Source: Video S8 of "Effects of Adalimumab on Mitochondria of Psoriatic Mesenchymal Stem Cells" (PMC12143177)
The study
The authors isolate mesenchymal stem cells from skin biopsies of psoriatic patients and healthy controls, treat some patient cells with the anti-TNF-alpha antibody adalimumab, expose cells to hydrogen peroxide or lipopolysaccharide (LPS), and examine mitochondrial shape and function.

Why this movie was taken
It belongs to a live-imaging series comparing control, psoriatic and adalimumab-treated psoriatic cells under each stress. Here, human psoriatic cells without adalimumab are treated with LPS for 2 h to mimic an inflamed environment. One greyscale panel shows epifluorescence of a transfected mitochondria-targeted cherry marker (bright = mitochondria); only transfected cells are visible. Frames are maximum-intensity projections from a Nanolive 3D Cell Explorer (60X). The printed clock runs from 0 to 132 min over 34 frames, about 4 min apart if evenly spaced (the methods state acquisition every 2 min). The exact moment of LPS addition relative to the clock is not stated. Scale bar 10 µm.

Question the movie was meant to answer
Does the shape and connectedness of the mitochondria in psoriatic stem cells change during LPS exposure, and if so, how and when?

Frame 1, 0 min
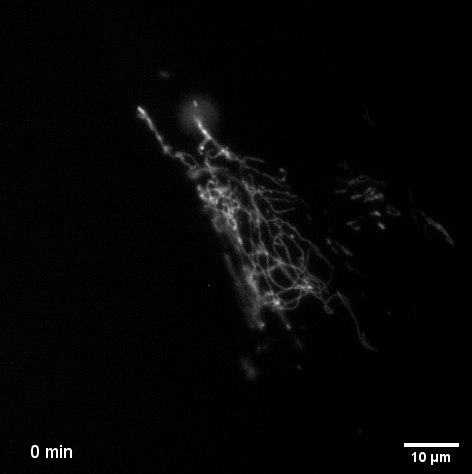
The mitochondria of this psoriatic mesenchymal stem cell form a largely elongated, connected reticulum at the start of the clock, lit by the mitochondria-targeted cherry marker. Long thin tubules branch and close into loops several micrometres wide through the cell body. They bunch into a denser tangle just behind the nucleus, and a thread runs forward along each side of it, probably on microtubules. The marker does not show the nucleus, but the paired refractive-index recording (Video S7) places it in the dark space between these two threads. Some crossings may be overlaps in the projection rather than true junctions.

In other cells, such networks reflect a balance: mitofusins and OPA1 fuse the outer and inner membranes, letting mitochondria share contents, while DRP1 constricts and divides them. LPS, typically sensed through TLR4, raises TLR4, MyD88 and NF-κB p65 in gingival mesenchymal stem cells [PMC10295455] and drives DRP1-dependent fission in macrophages [PMC12539210]. The movie asks whether that happens here, in cells from an inflammatory disease without TNF-alpha blockade.

Fusion therefore appears to dominate in the main network, with no widespread fragmentation. To the side, dimmer mitochondria lie as short, separate rods in thin cytoplasm, either a flat part of the same cell or a neighbour, so the starting state may not be uniform. Because the timing of LPS addition is unstated, this frame may not be a true untreated baseline.

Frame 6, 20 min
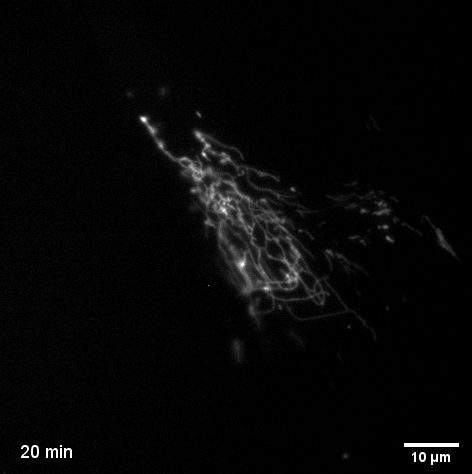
The main cell keeps its mitochondria long and branched through these 20 minutes while remodelling the network, with no general shift toward fission. The loops in the cell body change shape and position, but tubules several micrometres long persist and the dense tangle behind the nucleus remains.

The clearest event is at the end opposite the nucleus. The thread reaching outward there lies apart from the network by 4 min, about 10 µm long, and is only a few micrometres long by 12 min. Long thin tubules then extend from the body by 16 min, and at 20 min they appear to join a thread in that outer region. Division or pulling apart followed by motor-driven tubule extension, and probably fusion, would explain this, though overlap or a dim link could mimic both steps.

The dimmer mitochondria to the side remain mostly short rods, but at 16 to 20 min a faint thread from the main network spans the gap toward them. If it is continuous, those rods belong to the same cell, whose thin margin then keeps shorter mitochondria than its body; overlap remains possible. Any LPS signalling has not yet visibly broken up the main reticulum; ongoing remodelling alone cannot be credited to LPS.

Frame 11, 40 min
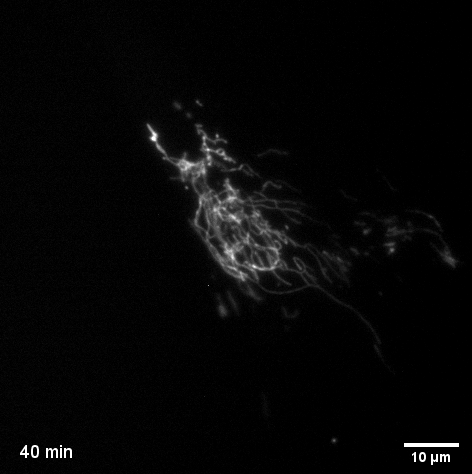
The main cell redistributes its mitochondria without fragmenting them. Between 24 and 32 min the dense region divides into two domains, a small cluster at the rear pole of the nucleus and a larger basket in the cell body, bridged by a few threads. The basket's open loops become more tightly packed by 40 min, and the rear edge of the network draws in by about 4 µm. Cytoskeletal pulling or a change in cell shape probably explains this better than fission, because the tubules stay long and the nucleus hardly moves, although projection could exaggerate the crowding.

At the opposite end, the outer thread separates again by 28 min and appears reconnected by 32 min. By 40 min a tubule extends roughly 20 µm there, with a possible weak join near its tip, where a short piece lay free at 36 min. This repeat favours reversible connection plus motor-driven extension.

To the side, some dim rods now lie beside longer curved threads, so that region is less uniformly short than before, and its assignment to this cell or a neighbour remains uncertain. Any LPS response has not produced net fragmentation.

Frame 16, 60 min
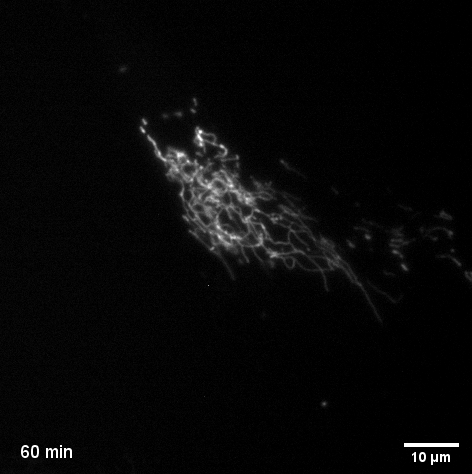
The main cell reunites its two mitochondrial domains, so the earlier split was a reversible redistribution, not a lasting division of the network. Tubules fill the thinly bridged gap from about 44 to 56 min, and by 60 min an almost continuous mesh of smaller loops reaches the rear pole of the nucleus.

The opposite edge of the network withdraws about 4 µm toward the nucleus, while the threads flanking the nucleus and the dim mitochondria to the side stay nearly in place, which argues against stage drift. The long outer tubule also pulls back, mostly after 48 min, and several threads converge along its path. Contraction of the cell's rear probably carries the mitochondria forward, with microtubule motors helping. The paired refractive-index recording (Video S7) supports this: a cleft opens between the cell's rear flank and its neighbour, and the nucleus itself advances about 3 µm.

Beside the nucleus, a beaded thread gives way to two short pieces by 60 min, consistent with local fission or a thin, dim link. Any LPS response still has not fragmented the main reticulum.

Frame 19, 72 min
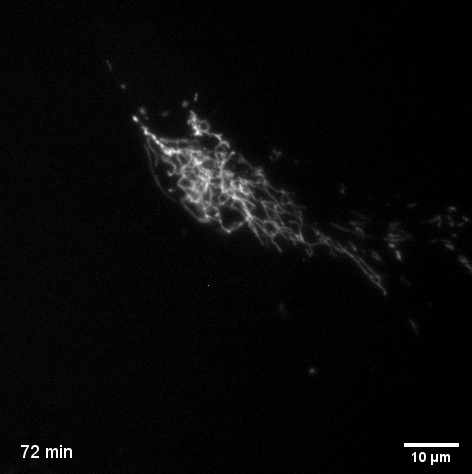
The main cell keeps moving its mitochondrial network toward the nucleus without breaking it up. Loose tubules along the rear edge withdraw by nearly 4 µm, and the outer region narrows by 72 min to a thin tract of nearly parallel threads. In the paired refractive-index recording (Video S7) the nucleus advances a further 2-3 µm in the same direction, so the cell body as a whole is shifting. An isolated bright spot well behind the network travels about 6 µm the same way, but by 68 min it overlies the nucleus of a neighbouring cell that is also moving forward. It therefore says little about contraction of the main cell; the neighbours may be moving together.

At the front, new connections appear. The looped segment on one side of the nucleus, largely set apart from the mesh behind it, is linked to it by a chain of tubules at 68 and 72 min. This suggests fusion, though overlap could mimic it. On the nucleus's other side, tubules spread into long threads, one arcing along the cell flank, probably guided by microtubules. The thread on that side reaches forward by 68 min, then shortens, with small pieces lying beyond it, so local fission remains possible.

Any LPS response still leaves tubules long and branched.

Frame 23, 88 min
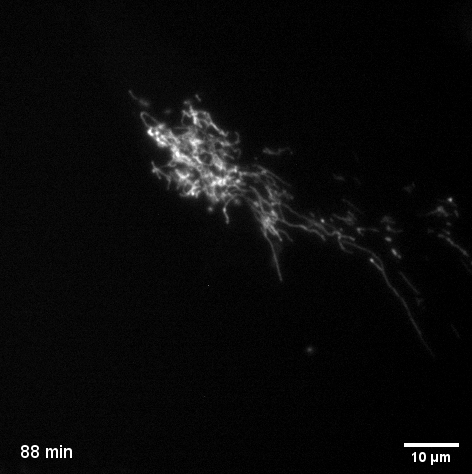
The main cell gathers most of its mitochondria into a denser mass against the rear side of the nucleus, while the mesh behind it thins into roughly parallel threads, some with free ends. In the paired refractive-index recording (Video S7) the nucleus advances about 3 µm more, while the rear edge of the network now retreats by only about 1 µm. Motor-driven clustering or cell contraction could explain the crowding. In virus-infected cells, dynein pulls mitochondria around the nucleus [PMC6598784], but these frames cannot tie the clustering to LPS.

Toward the rear, the outer tubule reaches about 14 µm farther by 88 min, mostly in the last 4 min, perhaps by joining a rod that lay ahead of it at 84 min. A second tubule, about 9 µm long, grows out of a bundle closer to the dense mass. Cytoplasm must extend at least as far as the outer tip, so earlier withdrawal of the network need not mean that the whole rear contracted.

A side tubule reaches a small separate piece by 80 min, but by 88 min the piece is isolated again, consistent with fission or retraction after brief contact. The long arcing thread also withdraws. Long tubules persist without widespread fragmentation, although crowding hides connections in the dense mass.

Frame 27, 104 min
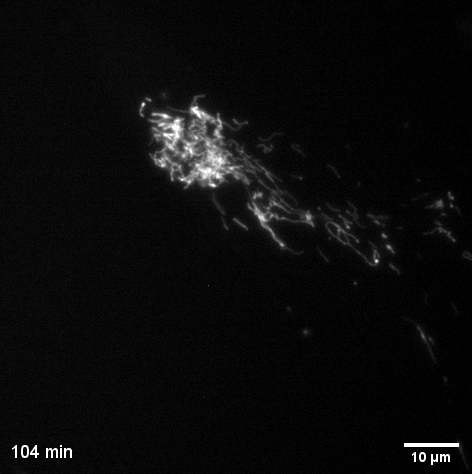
The main cell loses part of its long-range mitochondrial connectivity, most clearly toward the rear. The outer tubule, extended at 88 min, separates by 92 min. Its likely distal piece advances outward at about 2 µm/min through 96 min while the remainder becomes shorter segments. Outward transport fits kinesin on microtubules; the separation could be DRP1-driven fission or pulling apart at the weak join suspected earlier.

Separation remains reversible. The tubule that grew from the rear bundle gives way to a free thread about 10-14 µm long by 92 min. This thread lies near the rear cluster by 100 min and appears attached at 104 min, suggesting fusion, unless they merely overlap.

Beside the nucleus, the most forward thread disappears by 92 min, perhaps withdrawn or out of focus, and a persistent loop gives way to short pieces at 104 min. The dense mass tightens slightly, directly behind the nucleus, and its edge looks more rod-like. This suggests a peripheral shift toward fission, although crowding obscures the core. Timing is compatible with a delayed LPS response but cannot establish one.

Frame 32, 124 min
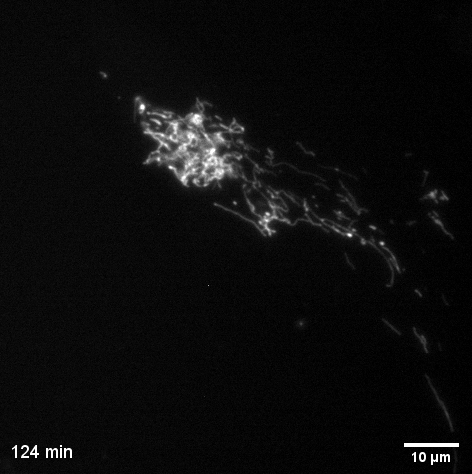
The main cell rebuilds much of its rearward mitochondrial connectivity, so the peripheral shift toward fission suggested at 104 min is not sustained. Separate loops and segments behind the rear cluster are drawn into nearly parallel tubules by 116 min, and at 124 min these curve outward as a largely continuous tract. Alignment along microtubules plus end-to-end fusion would explain this, though overlap could hide gaps.

Individual links remain brief. The side tubule reaches about 17 µm beyond the rear cluster at 108 min and is gone by 112 min, leaving a short rod nearby, consistent with breakage or retraction. Another thread grows from the dense mass at 116 min, appears to bridge it to the rear cluster at 120 min, and has a free end again by 124 min. Most of the farthest rear threads also become shorter, separate rods, though one about 11 µm long remains.

The dense mass is tightest at about 108 min and then loosens, revealing curved tubules and loops rather than a fragmented core. A few bright rounded spots could be swollen mitochondria or overlapping tubules. Despite LPS, fusion appears still able to offset local division.

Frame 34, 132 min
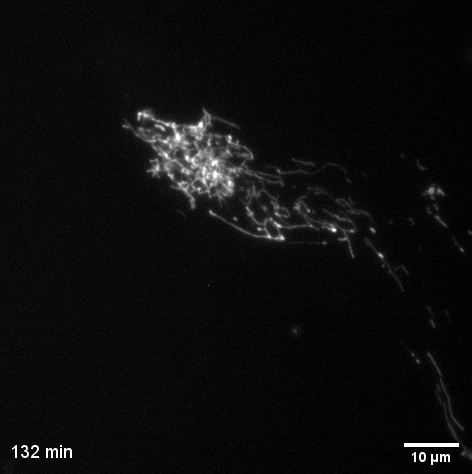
The main cell breaks the rear tract it had just rebuilt, so that recovery was brief. The curved tract divides into looped pieces by 128 min, and at 132 min an isolated thread about 11 µm long trails behind the cluster. The bridge to the dense mass also appears restored at 128 min and is open again at 132 min. Farther back, short rods give way to paired threads up to roughly 15 µm long, suggesting transport plus end-to-end fusion. A dim, bulb-tipped tubule extends about 8 µm from the rear cluster, as expected if a motor pulls it along a microtubule.

At the front, a separate piece lying forward beside the nucleus withdraws about 5 µm toward the network by 128 min and is no longer distinct at 132 min. The dense mass spreads by roughly a tenth and opens into small loops, which makes lasting swelling of the earlier bright spots less likely. In the paired refractive-index recording (Video S7) the nucleus has drifted back about 1-2 µm over the same minutes, so the compact arrangement is already relaxing.

In this cell, the movie shows repeated loss and repair of peripheral links without sustained fragmentation. Any LPS contribution remains unresolved without a known baseline or an unstimulated control.

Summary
Mitochondrial shape reflects a balance between fusion (mitofusins, OPA1) and division (DRP1), while motors and the cytoskeleton position the network. At 0 min this psoriatic stem cell carries a long, branched reticulum with wide loops behind its nucleus, and a thread along each side of it. Until about 60 min it mainly redistributes that network: it forms two domains by 32 min, packs a basket by 40 min and rejoins the domains by 60 min. The mesh draws toward the nucleus, by 88 min much of it forms a dense mass there, and it is most compact at about 104-112 min before loosening.

Connectivity changes at the same time. The rear tubule separates by 92 min and shorter segments appear, a rear tract is rebuilt by 124 min, and it breaks again by 128-132 min. At 132 min the dense mass shows small loops, while separate threads up to about 15 µm long lie far to the rear. Motor-driven transport, movement of the cell body and repeated fission and fusion would explain this, but the marker labels only mitochondria.

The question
The movie answers partly. Mitochondrial arrangement changes clearly: the area holding half of the mitochondrial signal falls by about 30% between 0 and 108 min and partly recovers by 132 min. Connectedness falls mainly at the periphery after about 88 min; compare 72 min with 104 and 132 min. The loss is intermittent, with repair at 124 min, and long tubules persist, so the cell does not fragment its mitochondria wholesale. Crowding and projection leave connectivity inside the mass uncertain. Whether LPS causes any of this is not answered: the addition time is unstated, this is essentially one cell, and no unstimulated recording is provided. In the companion LPS recordings, the same area falls only about 10% in a healthy cell (Video S4) and hardly changes in an adalimumab-treated one (Video S12), but one cell each cannot separate treatment from cell shape. Two hours may also be early: in macrophages, LPS-driven fission was measured at 6 h [PMC12539210]. Imaging light could contribute.

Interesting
First, the mitochondrial network gathers behind the nucleus. Its rear edge retreats roughly 16 µm between 0 and 104 min while its front edge moves little. The paired refractive-index recording (Video S7) shows the nucleus advancing about 8 µm between 48 and 96 min and a cleft opening along the cell's rear flank. Cell-body contraction or migration therefore probably contributes, alongside any dynein-driven clustering. Neighbouring cells shift the same way, so this need not be specific to one cell. Microtubule or myosin inhibitors could separate the mechanisms.

Second, rear links break and re-form within 4-12 min, possibly allowing content exchange between distant mitochondria. I am moderately sure of the apparent contacts and less sure of true fusion; touching mitochondria can also equalise their membrane potential without mixing matrix proteins [PMC3981180]. A photoactivatable matrix marker would show whether contents mix; DRP1 or mitofusin knockdown would test the machinery.

Third, long, paired threads appear about 60 µm behind the dense mass by 132 min. They could supply energy or calcium buffering to a trailing extension while most mitochondria cluster forward. Their presence is clear, but they may belong to a neighbouring cell, since the refractive-index images show overlapping thin cytoplasm there. Membrane and microtubule labels would settle this; kinesin inhibition would test outward transport.

